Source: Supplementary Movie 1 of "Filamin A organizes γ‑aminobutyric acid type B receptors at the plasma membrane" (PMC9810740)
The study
The authors label GABAB receptors, which are G protein-coupled receptors made of a GABAB1 and a GABAB2 subunit, and use single-molecule and super-resolution microscopy to ask what controls their location and movement on the plasma membrane of cell lines and neurons.

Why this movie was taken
It is part of the basic description of receptors in living CHO (hamster ovary) cells. The cells express SNAP-tagged GABAB1 with untagged GABAB2; expression time was cut to about 4 h to keep density low. A membrane-impermeable SNAP dye (probably SNAP-549; not stated for this movie) labels receptors at the surface. TIRF microscopy, one panel. White spots: receptor signal. Blue circles: particles detected by the tracking software; magenta lines: their computed trajectories. Not every bright spot is circled. No agonist is mentioned. The printed clock runs from 0.1 to 20.0 s over 300 frames; the legend gives 28 ms per frame, which does not match this clock. Scale bar 5 µm.

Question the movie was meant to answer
How do individual receptors behave at the cell surface over time, and do they all behave alike?

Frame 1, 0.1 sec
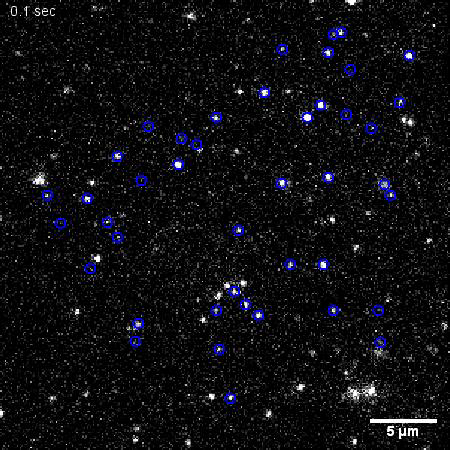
GABAB receptors are being watched here in the basal plasma membrane of a living CHO cell, the thin layer that TIRF illuminates. From other work, GABAB1 binds GABA, while GABAB2 couples to Gi/o proteins and masks an ER-retention signal on GABAB1, letting the pair reach the surface. Because the impermeable dye labels SNAP-GABAB1, each spot should report surface receptor, presumably as a heterodimer carrying at most one dye. CHO cells are not neurons and lack synaptic organisation, so movement here should reflect the membrane, the cortical actin beneath it and any partners the cell supplies. The experiment asks whether receptors diffuse freely, are confined or stay immobile.

At this moment the receptors are sparse and mostly separate, with roughly 40 tracked particles across about 34 µm of membrane, so short expression has kept density low enough to follow individuals. They already differ: some spots are several-fold brighter than others, which could mean several heterodimers together, since GABAB heterodimers can form larger oligomers, or simply uneven illumination or depth. Several receptors lie within a micrometre or so of each other in one group, and a few broader, hazy patches may be clusters or internalised receptor. Some circles hold barely any signal, so those detections are uncertain. One frame cannot reveal mobility.

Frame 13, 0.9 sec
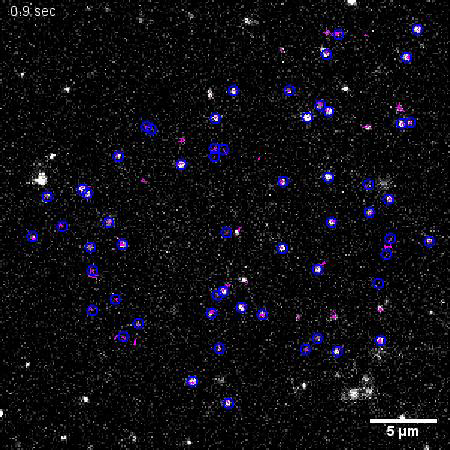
GABAB receptors already separate by mobility within 0.8 s. Several bright ones hardly leave their starting points, including the brightest of the close group high in the field and a steady one about 4.5 µm from it, which suggests tight confinement or tethering. Others wander: one receptor ends roughly half a micrometre from its start, and many leave short, tangled trajectories, as expected of Brownian diffusion slowed or interrupted by cortical actin or binding partners. The tracks are still too short to tell free diffusion from confinement.

One bright receptor near that group held nearly still, then vanished within about 0.15 s with no equally bright spot close by. Dye bleaching or blinking is the likeliest cause; endocytosis would usually take far longer. The broad patches stay in place, consistent with stationary clusters or compartments.

More particles are now tracked, but several were already visible and uncircled at the start, so this need not mean new receptor delivery.

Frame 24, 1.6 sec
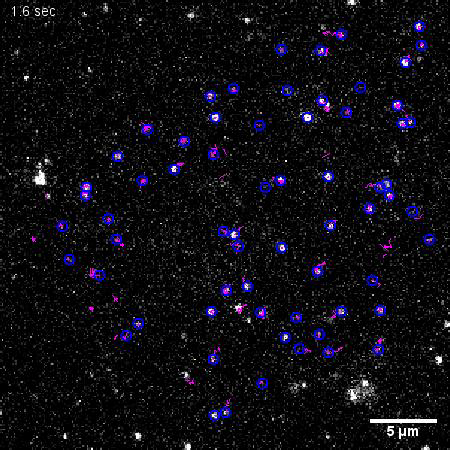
GABAB receptors keep their different behaviours over this second interval, which points to lasting differences rather than chance early steps. The brightest receptor and several others are still within about a tenth of a micrometre of their 0.9 s positions, probably held by partners, clathrin structures or actin-bounded domains. Others shift 0.6-0.9 µm in varied directions, as thermal diffusion predicts; directed transport is not evident.

One receptor near the middle of the cell area wanders briefly, returns and hovers after an earlier displacement of about half a micrometre, hinting at temporary trapping, although a random walk could also do this.

Close receptors do not necessarily fuse: two stay about 0.6 µm apart until the brighter one, bright from about 1.0 to 1.5 s and fixed within about 0.1 µm, is lost by 1.6 s. Its neighbour does not brighten, favouring dye blinking or bleaching over merger.

Contrary to the earlier note, not all hazy patches persist: a smaller one toward the lower right fades into background, perhaps a labelled vesicle leaving the evanescent field, whereas the one near the right edge only flickers and remains.

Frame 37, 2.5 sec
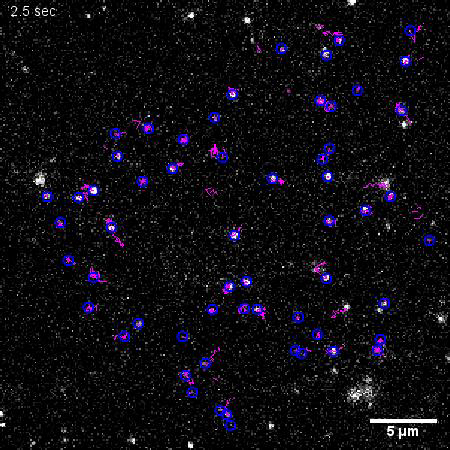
Some GABAB receptors now show two behaviours within a single track, so mobility can change in one receptor as well as differ between receptors. One lingers in a spot, leaving a compact knot of trajectory, then shifts roughly 0.4 µm between about 1.9 and 2.1 s and hovers at its new place. This resembles escape from one confining zone into another, perhaps across actin fences or between transient partners, though a random walk can look similar. Meanwhile the steady bright receptor noted earlier remains within about 0.1 µm, so its tether or trap outlasts 2 s.

The brightest immobile receptor stays strong until 2.1 s and is gone by 2.2 s. Such abrupt loss weakens the earlier idea that it was a cluster of many receptors, since independent dyes should bleach stepwise; one or a few dyes switching off fits better.

Two close neighbours move from about 0.7 to 1.3 µm apart, with no sign of a stable complex.

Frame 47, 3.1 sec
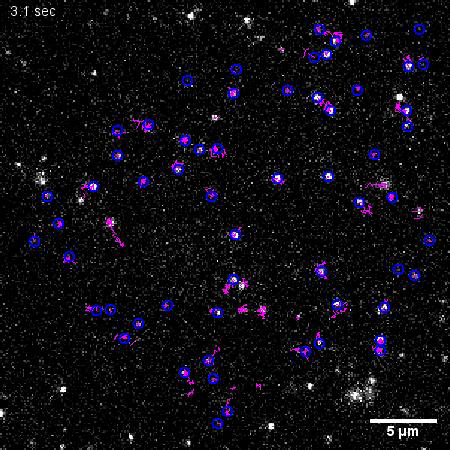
GABAB receptors now show encounters that do not obviously become lasting complexes. In the lower middle of the cell area, two receptors about 1.4 µm apart at 2.5 s close to roughly 0.6 µm by 2.9-3.0 s, then sit about 0.8 µm apart. Another pair narrows from about 1.2 to 0.9 µm and separates to about 1.35 µm at 3.1 s. Both pairs remain resolvable, so chance diffusion explains them better than binding, although the receptors could exchange identities in the tracking.

One receptor with a fairly straight trail over a micrometre long has stayed within about 0.4 µm throughout this interval. It has probably entered a confining zone or met a transient partner; a random walk could still produce this. Its circle comes and goes while its signal remains, so that gap is a tracking failure rather than receptor loss. The steady bright receptor still hardly moves after 3 s, while others shift up to about 0.8 µm.

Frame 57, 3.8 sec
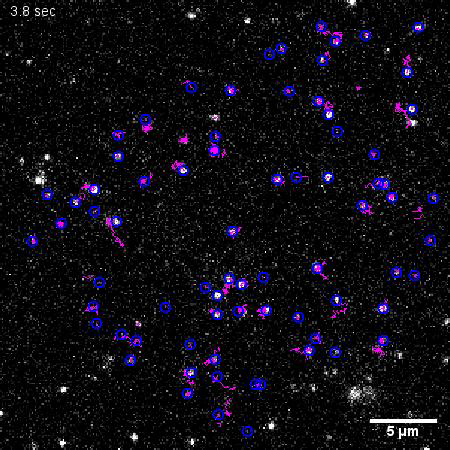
GABAB receptors keep the same mixture of behaviours, and the long-lived traps persist. The steady bright receptor remains within about 0.1 µm of its 3.1 s position, while a receptor on its left also barely shifts and others move 0.3-0.5 µm. The receptor with the long, straight trail is tracked again by 3.5 s and ends about 0.45 µm from its 3.1 s position, edging out beside its compact knot. That favours loose confinement over a fixed tether.

Near the pair in the lower middle, a bright receptor appears abruptly between 3.6 and 3.7 s and remains at 3.8 s. It lies within about 0.1 µm of where a bright held receptor was lost by 1.6 s, so a tethered receptor whose dye left a dark state is the likeliest cause; another receptor captured at the same site, or recycling of labelled receptor, is possible, but newly made receptor should be unlabelled. The pair itself widens from about 0.8 to 1.05 µm, weakening any case for stable binding. Two receptors to its lower right regain detection beside their earlier knots, so lost circles can be gaps in detection of receptors that stayed put.

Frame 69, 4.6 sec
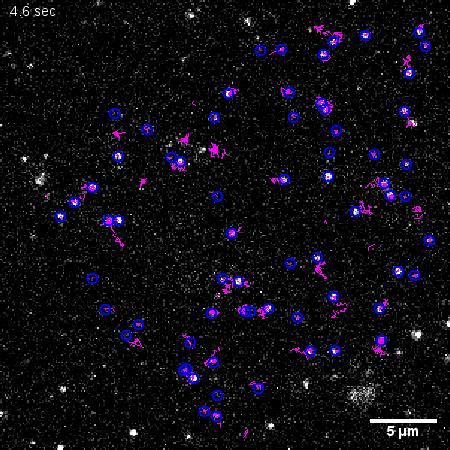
GABAB receptors show here that confinement can be temporary. The receptor left of the steady bright one keeps its place until about 4.2 s, then edges roughly 0.4 µm out of its trajectory knot by 4.6 s, while the steady one stays within about 0.1 µm. My earlier reading of both as long-lived traps now holds only for the second. The first probably slipped past an actin barrier or lost a weak partner, though random diffusion remains possible.

The bright receptor that reappeared beside the lower-middle pair stays within about 0.1 µm, but its signal drops for a single frame at 4.1 s and again at 4.6 s. Immobility with such abrupt, brief losses fits dye blinking on a held receptor better than delivery followed by internalisation within a second.

High in the field, two receptors fluctuate between roughly 1.2 and 0.5 µm apart and remain distinguishable, so proximity alone is no evidence of binding. The large hazy patch at lower right keeps nearly the same total signal while its bright foci flicker, which is no evidence that its contents have moved deeper.

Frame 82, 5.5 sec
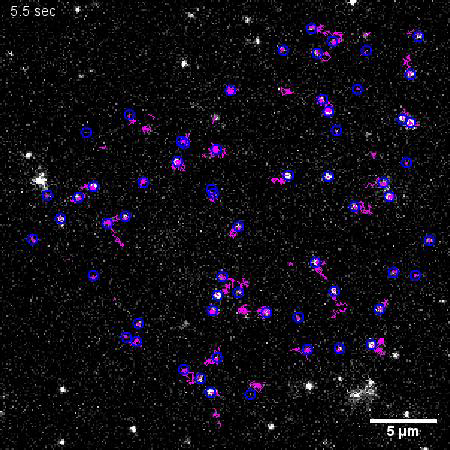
GABAB receptors keep switching between confinement and wandering. Toward the lower right of the cell area, a receptor whose trail holds two compact knots leaves the denser one and drifts to about 0.85 µm from its 4.6 s position. The receptor left of the steady bright one, which had already left its knot, moves another 0.4 µm, while the steady one still barely moves after 5.5 s. Probably only the most stable partner or barrier holds a receptor this long.

Beside the lower-middle pair, a bright immobile receptor is back by 4.7 s and stays bright to 5.5 s at the same place, so the dip at 4.6 s was a brief dye blink and its tether outlasted the dark period. On the left, the straight-trail receptor has left its compact knot and moves from about 0.75 to as much as 1.45 µm away, while a second, dimmer receptor is detected in that knot. The two therefore show no lasting complex, and the knot may be a site that holds more than one receptor in turn.

The lower-right hazy patch brightens modestly, so its contents have not simply moved deeper.

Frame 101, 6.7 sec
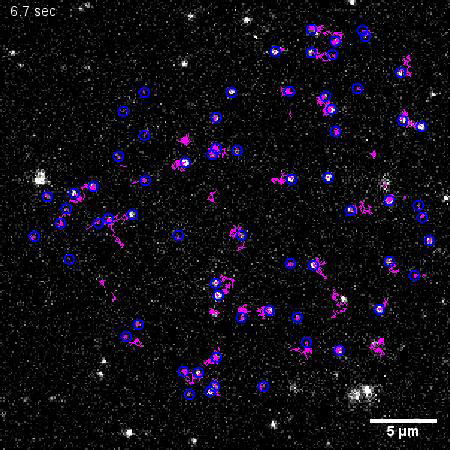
GABAB receptors show more clearly that confinement can give way to rapid wandering. In the lower right of the cell area, one receptor hovers within about 0.3 µm until roughly 6.3 s, then moves about 0.7 µm in the next 0.4 s. It probably crossed an actin barrier or released a weak partner, although a random walk can produce such a run. It loses its circle at the end but remains bright, so only the tracking lapses.

Near the right edge, two receptors separate from about 0.7 to 1.4 µm because one wanders off while the other stays almost in place. Neighbours so close can therefore be held differently, which argues against a stable complex. A weaker detection is left at the place the wanderer came from, so another labelled receptor may be held there.

The steady bright receptor and the recovered one beside the lower-middle pair end within about 0.1 µm of their 5.5 s positions, so their holds last. The two-knot receptor does not return to its dense knot: it hovers about 0.8-0.9 µm away throughout, dimming at times, so its drift was a real change of place.

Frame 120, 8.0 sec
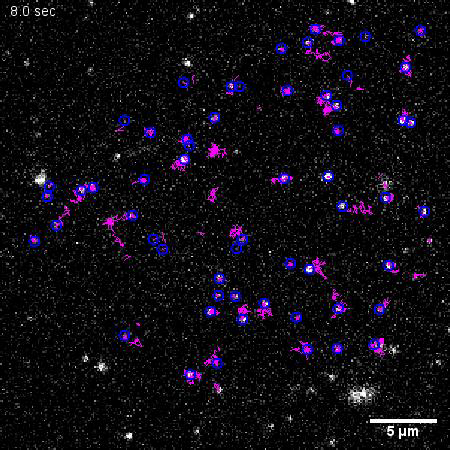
GABAB receptors can roam from a held neighbour and leave another receptor in their place. Near the right edge, the wanderer keeps going, reaching about 2.4 µm from its held neighbour by 7.3 s, turns back to about 1.8 µm by 7.6 s and is undetected from 7.7-7.8 s, probably through weak signal, blinking or bleaching. The site it came from is still occupied: a weaker receptor is detected there through most of this interval, about 0.5-0.7 µm from the held one. The two remain distinguishable, so contact is not shown.

The lower-right receptor that ran 0.7 µm and lost its circle is tracked again by 6.9 s, supporting a tracking lapse. It then shifts only about 0.5 µm by 8.0 s, probably slowing in a new zone, though a random walk could look similar.

The steady bright receptor still moves less than 0.1 µm. On the left, the straight-trail receptor, now about 1.8 µm from the knot it left, hardly advances, while the dimmer receptor in that knot disappears and is redetected in the same place, which fits blinking or weak signal from a confined receptor better than repeated removal and delivery.

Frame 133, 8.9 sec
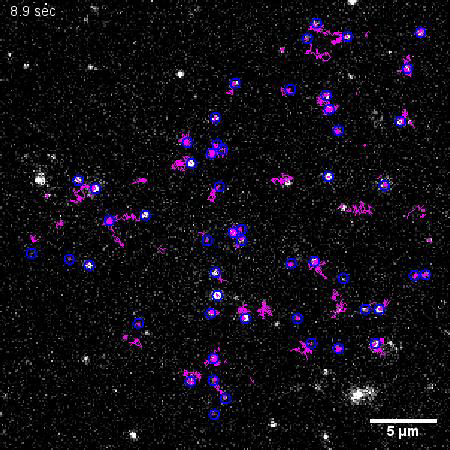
GABAB receptors continue to diverge in mobility, and one makes a longer excursion. On the left, the straight-trail receptor travels about 1 µm further in 0.9 s, reaching about 2.7 µm from the knot it left. The successive steps point mostly one way, but over so short a run thermal diffusion can do this, so I would not infer motor transport. The dimmer receptor in that knot goes undetected until about 8.6 s, then reappears there, which supports blinking or weak signal from a confined receptor.

In the lower middle, the almost stationary receptor goes dark from about 8.0 s, then brightens between about 8.3 and 8.6 s and stays bright, while its resolved neighbours remain over 1 µm away. None of them merged with it; probably a dark dye recovered, though an unseen receptor could have joined.

Near the right edge, the weaker neighbour of the held receptor is detected only on and off, about 0.7-1.1 µm away, and not at 8.9 s, giving no sign of lasting binding. The steady bright receptor remains fixed.

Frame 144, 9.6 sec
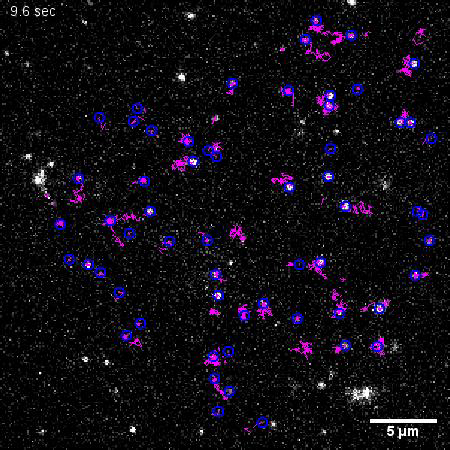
GABAB receptors keep their split between held and roaming, but the longest excursion now slows. On the left, the dimmer receptor stays within about 0.1 µm of the knot, while the straight-trail receptor that left it adds only about 0.5 µm, mostly by 9.3 s, and hovers about 3 µm away. That loss of pace further weakens any case for steady directed transport; diffusion with a pause, or a new confining zone, fits better.

Just above them, a bright receptor holds its place at 9.0 s and is gone by 9.1 s. Its neighbour, about 1.4 µm away, does not brighten, so bleaching or blinking is likelier than merger.

Higher in the cell area, a receptor in a dense knot goes undetected around 9.1-9.3 s, then is found in the same knot, so its confinement probably outlasts its dark or dim period. High on the right, another drifts about 0.7 µm, leaving its knot. The steady bright receptor remains fixed. The new detections at upper left barely exceed background and may not be receptors.

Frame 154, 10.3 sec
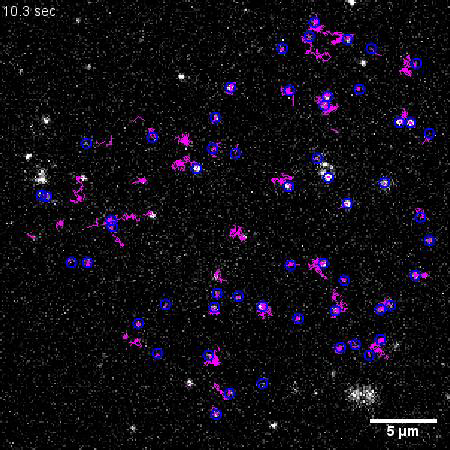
GABAB receptors stay held or roaming, but one held receptor shows brief brightness changes that one steady dye would not explain. In the lower middle, the almost stationary receptor that brightened earlier flares at about 10.1 s with a diffuse halo, then is dimmer than before by 10.3 s, still within about 0.2 µm. Its tracked neighbours stay about 1 µm or more away, so none merged with it. Labelled receptor in a vesicle fusing or passing close to the membrane could cause this, as could a stray fluorescent particle; dye recovery alone does not account for the halo.

The steady bright receptor hardly moves while a blurred bright object crosses beside it at 10.1-10.3 s, jumping about 1.5 µm between some successive frames. GABAB receptors elsewhere diffuse at only about 0.03 µm²/s (PMC8807474), so this is probably a loose particle or vesicle, not a membrane receptor.

On the left, the far-travelling receptor loses its circle but shines within about 0.3 µm of its 9.6 s position, extending its pause. The receptor in the knot it left is detected in most frames, consistent with confinement there.

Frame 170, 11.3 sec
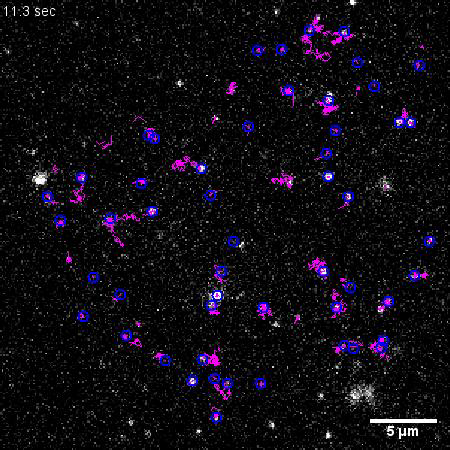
GABAB receptors held in place keep their positions while their brightness changes. In the lower middle, what appears to be the nearly stationary receptor that flared and then dimmed is bright again by 10.5 s and mostly stays so, regaining a faint halo by 11.3 s. A resolved neighbour lies about 0.8-1 µm away throughout, so it has not merged. Repeated brightening at one site weakens my idea of a single vesicle fusion or a passing particle. A blinking dye on a tethered receptor, or a docked compartment holding several labelled receptors, fits better, and the halo favours the second.

The blurred object beside the steady bright receptor is gone by 10.5 s, and that receptor still moves less than 0.1 µm, so their closeness was probably coincidental. On the left, the far-travelling receptor is tracked again by 10.5 s and stays within about 0.3 µm, as the receptor now in its former knot remains some 3 µm away. Its pause now approaches 2 s, suggesting a new confining zone. Elsewhere, receptors still shift 0.4-0.6 µm.

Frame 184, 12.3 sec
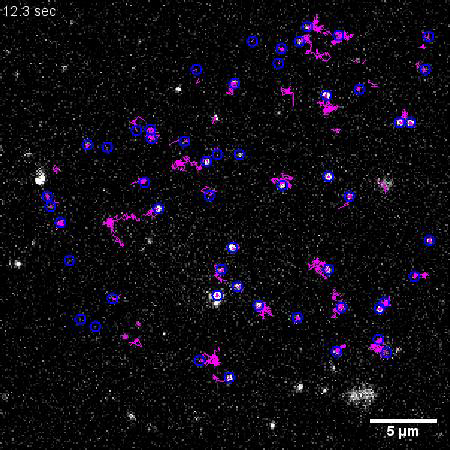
GABAB receptors held at one site and receptors drifting between sites still coexist. On the left, the far-travelling receptor hovers until about 11.8 s, then edges outward by 12.3 s, about 0.5 µm in total, reaching some 3.6-3.8 µm from the knot it left. That weakens my suggestion of a new confining zone: it was brief or leaky, or just a slow stretch of random walk. Above it, another receptor creeps about 0.6 µm farther from its dense knot.

In contrast, two receptors high on the right, only about 0.85 µm apart, both stay fixed, like the steady bright one. They are probably held separately, or share a structure too large to resolve.

In the lower middle, the halo around the bright held receptor persists, fluctuating, to 12.3 s, still fitting a docked labelled compartment. Its neighbour closes from about 0.85 to 0.6 µm and loses its circle, but its signal remains separate, so merger is not shown. Farther left, a receptor holds still until 11.8 s and is gone by 11.9 s, probably bleached or blinking.

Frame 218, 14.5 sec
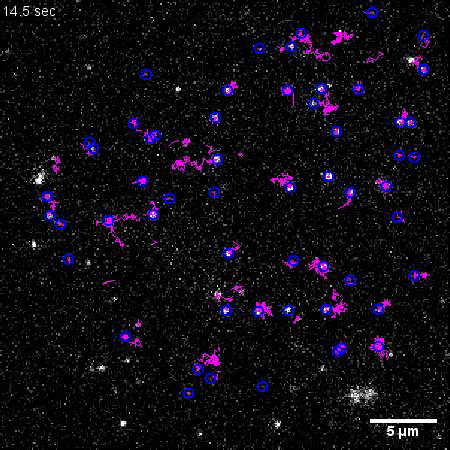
GABAB receptors show here that a long excursion can turn back. On the left, the far-travelling receptor shifts about 0.7 µm by 13.0 s, pauses until 13.4 s, then moves nearly 1 µm another way, ending about 3.4 µm from the knot it left, nearer than before. Such reversal fits diffusion with pauses better than motor transport. The other receptor is still detected in that knot, and the steady bright receptor remains fixed beyond 14 s.

High in the field, two receptors lie roughly 0.4-0.7 µm apart from 13.0 s. At 14.5 s only one is circled, but the other still shines about 0.6 µm away, so they have neither merged nor clearly separated; a brief contact or shared confining area is possible. A weak new detection lies about 1.3 µm off.

In the lower middle, the held receptor loses its halo by 12.5 s, dims by 13.4 s, is dark at 13.8 s and returns, somewhat dimmer, at the same site from about 14 s. That weakens my docked-compartment idea and favours a few blinking dyes on held receptor. Another receptor settles about 1.1 µm away; it may have left this site or be the earlier neighbour.

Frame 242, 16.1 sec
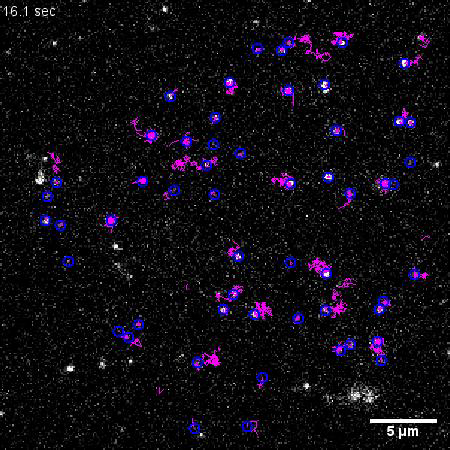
GABAB receptors reinforce that long excursions here are diffusive. On the left, the far-travelling receptor drifts only about 0.6 µm by 16.0 s and is gone by 16.1 s, with no bright receptor nearby to account for it; bleaching or blinking is likeliest. The straight trail and the path away from the knot vanish together with it, so the software treats them as one continuous excursion. A second receptor is still detected at that knot, so the site outlives the departure of the first.

Above them, the receptor that had crept away from its dense knot comes back by about 0.8 µm in small steps, as an undirected walk can.

High in the field, the close pair stays within roughly 0.4-0.7 µm, sometimes with only one circled, and two signals are still resolved at 16.1 s. Lasting closeness could reflect a shared confining area, but not demonstrated binding. The steady bright receptor and the fixed pair high on the right hardly move.

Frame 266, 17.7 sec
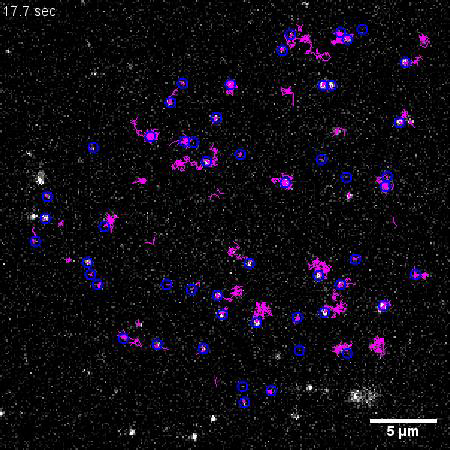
GABAB receptors that barely move can still disappear from view, so this interval shows the limit of the dye as well as of any tether. Right of centre, the steady bright receptor followed from the start holds within about 0.1 µm until 16.8 s and is gone by 16.9 s, in a single step. No comparably bright receptor newly appears beside it, so bleaching or blinking is likelier than release or endocytosis. On the left, another held receptor is detected until 17.4 s and lost by 17.7 s, probably similarly.

High in the field, two bright receptors roughly half a micrometre apart at 16.1 s stay resolved and end about 0.7 µm apart, side by side. They may share a confining area, but they have not visibly merged.

Lower on the left, a receptor detected from 16.7 s stays within about 0.3 µm through 17.7 s, so short-term confinement continues. Two more detections lie beside it by 17.5 s; their near-alignment alone does not demonstrate a shared structure.

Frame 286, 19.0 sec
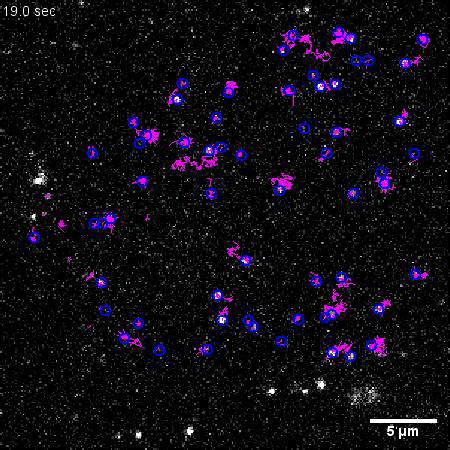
GABAB receptors outlast some of their computed tracks here, so part of the apparent turnover is software rather than biology. In the lower middle, two receptors lose long, dense trajectories, one by about 18 s and the other by 19.0 s, yet each still shines within about half a micrometre of its place at 17.7 s. Confinement times read from track length will therefore be too short for such receptors.

Two lower-middle neighbours again differ in hold: one stays within about 0.1 µm, while the other hovers until 18.6 s, then steps about 0.5 µm by 18.8 s, probably escaping a small zone, though a random walk could do this.

High in the field, the side-by-side bright pair widens from about 0.7 to 1.1 µm, weakening any case for a stable complex or tight shared confinement. The three near-aligned receptors on the left hold their places for about a second before the brightest goes dark around 18.6-18.8 s, and only one is circled at 19.0 s. They look separately held, with no evidence for a shared structure.

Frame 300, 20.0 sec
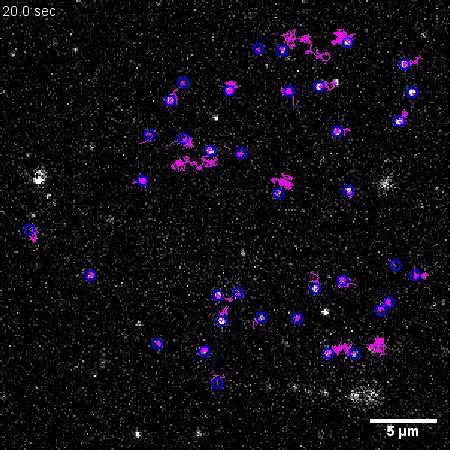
GABAB receptors end the movie as mixed as they began. Two in the lower middle stay within about 0.1 µm, as does a bright one high on the right, while another at lower right drifts roughly 0.5 µm by 19.5 s and then hovers, probably in a new confining zone or simply by chance diffusion. On the left, sites that had gone dark are detected again in place, favouring blinking.

Tracked particles fall from about 60 to just under 40, but mostly in the last 0.7 s. A similar ramp opened the movie, so the software probably drops short tracks at both ends; this is not wholesale receptor loss. At lower right, one receptor loses its long trajectory by 19.4 s, yet a signal persists within about half a micrometre. Near the right edge, a dense knot loses its track while a broad glow remains, so it may be a cluster or labelled compartment rather than one receptor.

High on the right, a receptor appears by 19.4 s and stays nearly fixed, more likely dye recovery than delivery.

Over 20 s, receptors differ in mobility and some switch, but neither actin nor a binding partner is identified as the cause.

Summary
GABAB receptors here appear as sparse surface labels in the basal membrane of a CHO cell, presumably GABAB1/GABAB2 heterodimers. Thermal motion should carry them sideways, while membrane, cortical actin or partners may slow them. By 0.9 s some already hold still while others wander. The steady bright receptor keeps within about 0.1 µm until 16.8 s, then disappears in one step. A central receptor roams an area roughly 1.5 µm across, as loose confinement would allow. On the left, a receptor leaves a compact knot from about 3.6 s, is over 3.5 µm away at 12.3 s and reverses by 14.5 s, fitting diffusion better than transport; a second receptor is meanwhile seen in the knot. Other receptors leave knots and slow again. Close pairs stay resolved or separate, with no lasting complex shown, although one pair stays within about 0.7 µm for some 5 s. Sudden losses probably reflect bleaching or blinking; circles also lapse while receptors remain visible. Tracked particles fall to just under 40 only in the last 0.7 s, probably because the software drops short tracks at the end, not because receptors left the surface.

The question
The receptors do not all behave alike: some stay almost fixed, some roam small areas, some travel micrometres, and a few seem to switch. The movie answers this clearly for the mixture and partly for switching. The 3.8, 8.9 and 12.3 s frames show fixed receptors beside spreading trajectories; at 20.0 s the contrast remains. Switching is less secure because tracks can swap identities or lapse, and random walks can mimic trapping. Faint detections near background add uncertainty. It cannot give fractions, causes or oligomer size. If 28 ms per frame is correct, times shorten and speeds rise about 2.4-fold; the mixture stands.

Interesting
Some membrane sites seem to hold receptor throughout. One lower-middle site is bright at 1.0-1.5 s, dark, bright again from 3.7 s, and still occupied within about 0.1-0.2 µm at 20.0 s, despite flares and dark periods near 8.1 and 13.8 s. This could be one tethered, blinking receptor or a site capturing several in turn. I am confident in the recurrence, not the identity. Two-colour labelling with photostable dyes, plus clathrin and actin markers, could distinguish these.

Receptors may hop between confining zones, as the left-hand track and several knots suggest. Confidence is moderate to low. Comparing tracks with simulated diffusion and fixed-cell controls, then disrupting actin with latrunculin, would test this.

Hazy patches on the left, near the right edge and at lower right persist for 20 s, with flickering foci at lower right. They could be surface clusters, labelled endosomes, or out-of-focus fluorescence. I am confident they persist, but unsure what they are. Cleavable surface label, endosome markers and untransfected, dye-treated cells would help.

